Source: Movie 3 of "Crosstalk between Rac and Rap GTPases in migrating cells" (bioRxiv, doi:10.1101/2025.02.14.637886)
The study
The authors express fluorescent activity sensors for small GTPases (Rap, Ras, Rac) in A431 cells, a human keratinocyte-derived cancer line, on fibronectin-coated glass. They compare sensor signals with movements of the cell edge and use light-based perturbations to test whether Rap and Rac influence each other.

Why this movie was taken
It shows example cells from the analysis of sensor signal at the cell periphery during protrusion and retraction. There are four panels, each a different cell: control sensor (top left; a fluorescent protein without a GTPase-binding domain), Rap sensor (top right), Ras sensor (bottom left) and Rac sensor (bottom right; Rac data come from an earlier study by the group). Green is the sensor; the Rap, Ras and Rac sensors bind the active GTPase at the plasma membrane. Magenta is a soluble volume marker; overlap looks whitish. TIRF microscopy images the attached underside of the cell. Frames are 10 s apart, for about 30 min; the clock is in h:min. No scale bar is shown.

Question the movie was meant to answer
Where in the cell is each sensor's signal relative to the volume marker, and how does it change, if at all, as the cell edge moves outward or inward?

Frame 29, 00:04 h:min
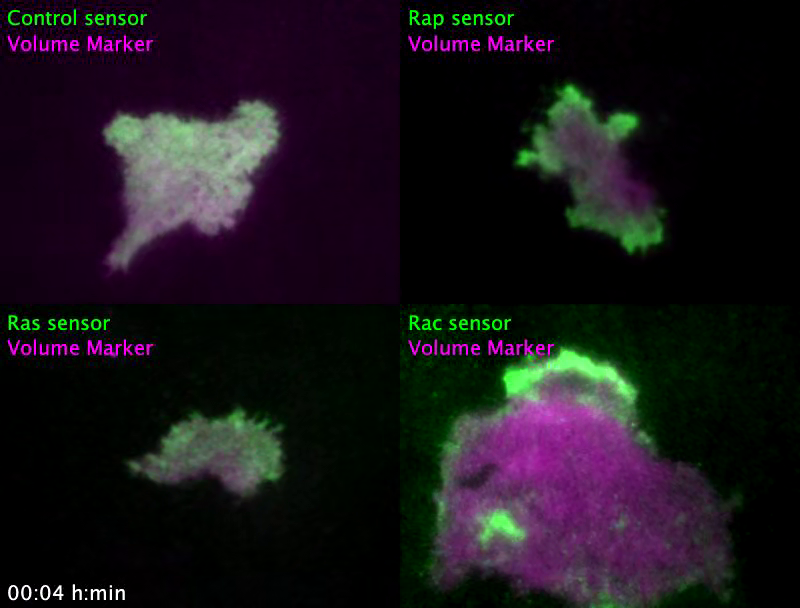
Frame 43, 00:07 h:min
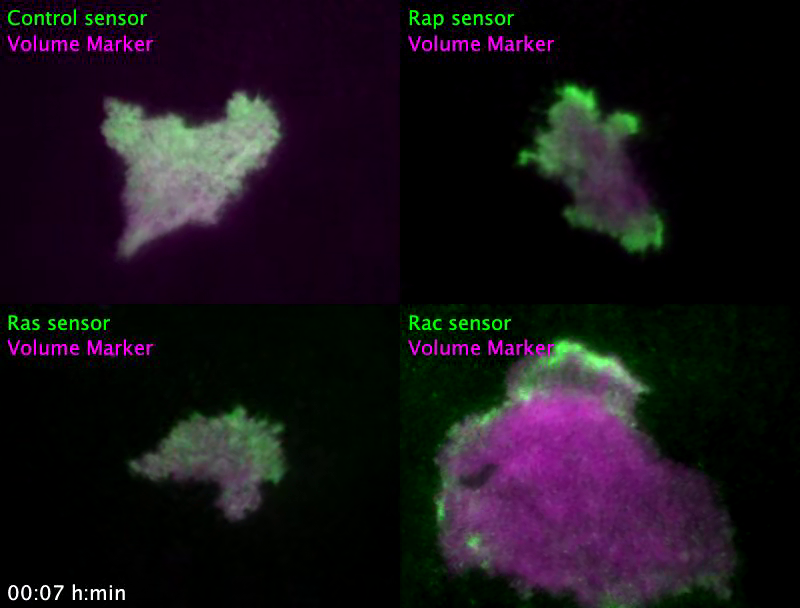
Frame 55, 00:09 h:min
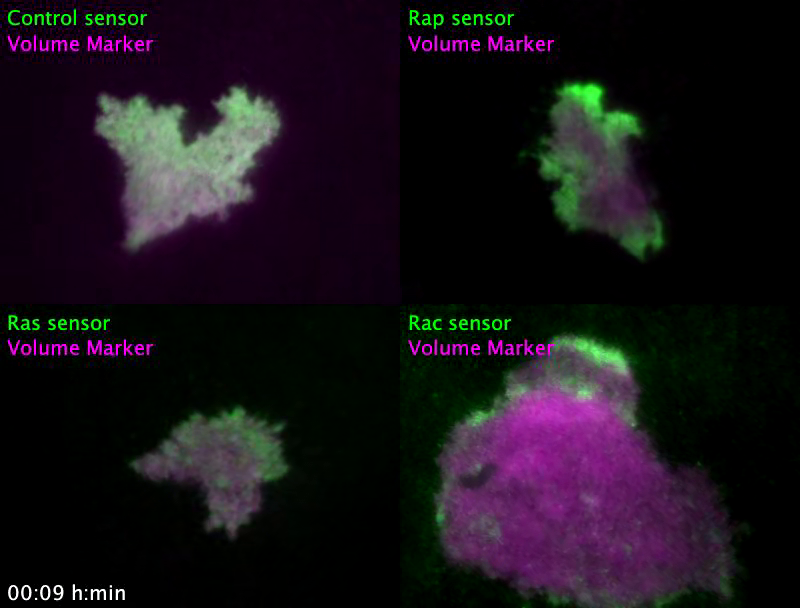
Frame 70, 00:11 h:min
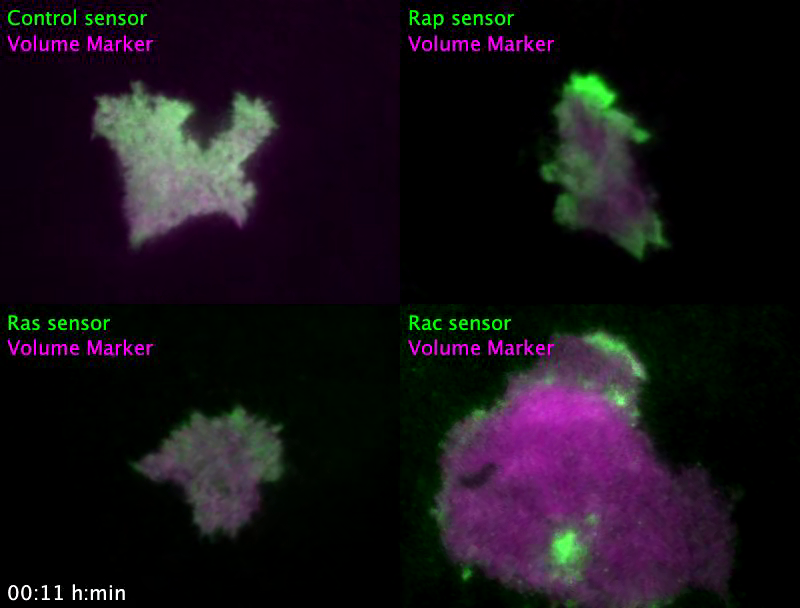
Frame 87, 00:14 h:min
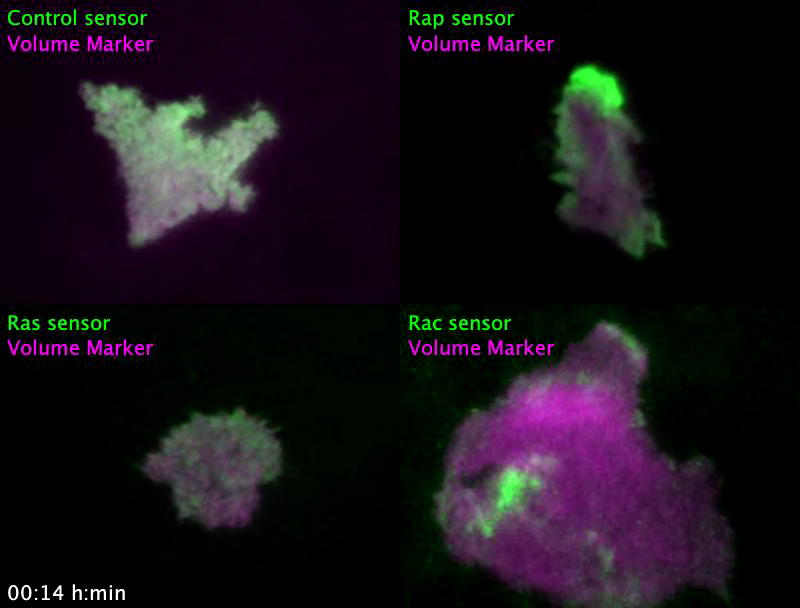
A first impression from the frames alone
Basal Rac patches hollow into rings, burn out and return to recovered sites, unlinked to the edge. Patches grow, empty in the centre and break into rings or arcs (frames 36-43 and around 52-55). The site of the first patch stays dark for minutes, then reignites around frame 67. The earlier notes record a steady volume marker while the centre falls, which argues against membrane lift-off. Established: excitable cortical waves with refractory behaviour occur in other cells. Inference: positive feedback with delayed inhibition. Podosome-like rosettes, adhesion turnover or ventral endocytic structures could also make Rac-positive rings. The background frames the movie around edges, so this edge-free activity is unexplained by it.

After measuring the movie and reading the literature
Active Rac band travels beneath one cancer cell
On the attached underside of one cancer cell, patches of active Rac flare and fade away from the cell edge and one of them travels as a band across the cell centre, which resembles signal waves already known from other cells.

What cannot be said comes first: a refractory period, a link to the edge or its absence, and the mechanism are all untested here, and the main event was seen once, in 1 of 3 Rac-sensor cells.

Rac is best known for pushing out the cell edge, which this movie was made to measure. In the Rac cell, bright patches also appear on the attached underside away from the edge. They are real: the sensor rises about four-fold over its local baseline for about 100 s, while the soluble volume marker rises about 5%, and the control-sensor and Ras panels show essentially none. Loss of membrane contact would lower the marker, so it is not the cause.

The first reader's rings are poor evidence. The lower-left patch brightens in its centre, spreads as the centre falls, and shows a shallow dip only when nearly gone; by eye it is a C-shape breaking into lumps. The later ring is an arc beside a fixed dark void. Return is right for the two sites followed; 115 of 411 blocks were active more than once.

The reader missed the main event. From frame 82, one connected zone holds three quarters of central activity. Its ridge moves steadily rightward (R2 0.97), about 2.4 um/min if the figure's scale bar transfers, then stalls from frame 163.

Membrane active 1-4 min earlier reignites at the rim in about 3% of cases, against about 40% for longer-rested membrane. But the reversed movie gives a similar contrast, and 47 of 149 repeat intervals were under 4 min. My edge-velocity test failed its own positive control. Centre and edge activity alternate slowly (r about -0.6) but not fast (0.05).

In Movie 5 a central Rac patch forms before the light pulse and outside the target circle, but stays in place. Movie 4 shows Rac at the edge only. In Movie 1 a Rap pulse sweeps the centre. The paper reports those Rap pulses (Fig. 1) and shows the Rac patches unlabelled in Fig. 2j, plotting only the edge.

The best explanation, inferred at about 65%, is a ventral wave from an excitable or oscillatory network, consistent with the paper's brief Rac response followed by inhibition. Expanding Rac1-dependent rosettes and ventral waves are known in other cells. What is left as new is a live active-Rac band in one A431 cell. More cells, actin and Rap imaged with Rac, and paired Rac pulses would test it.

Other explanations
1. Ventral actin or podosome-like rosettes, or adhesive actin waves, as the cause: about 20%. For: Rac1- and WAVE-dependent rosettes that expand as waves and dissolve in minutes; adhesive ventral actin waves (abstract). Against: no clean ring; no marker to test it. Overlaps the leading explanation.
2. Endocytic or macropinocytic structures: about 7%. For: active Rac patches in Dictyostelium cups (abstract). Against: the band drifts for over 10 min.
3. Membrane height or focus: about 4%. For: the marker does rise 5%. Against: sensor rises about four-fold over its local baseline (1.3 to 5.1); control sensor shows none.
4. A wandering active zone without any refractory memory (moving source or scaffold): not excluded, about 4% as a separate cause; time reversal gives a similar contrast.
5. Bleaching or display: negligible; patches rise and fall locally.
Slow centre-edge opposition could be sensor competition, a shared pool, or chance over about three swings.

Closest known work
Nearest opened: PMC4370635 (keyword passages): ventral rosettes in MDA-MB-231, Rac1/WAVE dependent, expanding as waves and disassembling in minutes by TIRF, seen by cortactin and actin after ARF6 hyperactivation. Left as new: a live sensor for active Rac, in one unperturbed A431 cell, travelling as a band.
PMC10724141 (keyword passages): same group, source of the Rac data, same p67phox sensor and cell line; edge-coupled Rac; central waves not found in the passages read.
PMC7380942 (opened): Rac1/RhoA waves from front to cell body in MDA-MB-231, excitable-medium model; live RhoA FRET, Rac1 in fixed cells.
PMC12380181 (opened): review of ventral signalling waves and refractory zones.
Abstract only: PMC6413885 (cortical waves of protrusion regulators), PMC11658709 (rotating and oscillating active-Rac1 domains in Dictyostelium), PMC3206032 (adhesive ventral actin waves).

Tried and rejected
Lift-off: rejected. Drift, duplicates, saturation: not the cause. First area and edge masks were corrupted by the label text (jumps at about frames 22, 80, 150); their results (centre-edge r 0.46 raw, 0.00 detrended; centre against area velocity from -0.45 to 0.40) are discarded but differ from the redone values (a check against), so the edge results depend on the mask. First 'hot fraction' counted the edge lobe as interior. Edge-velocity coupling: positive control failed. Avoidance of recent sites: contrast survives reversal; short repeat intervals count against it. Centre-edge opposition: absent on fast scales. Movie 4 central measure: empty region. Movie 1 Ras comparison: ad hoc divisor, not used. Not done: simulated drifting blobs, sector-wise edge coupling, Ras and control panels of equal cell size.

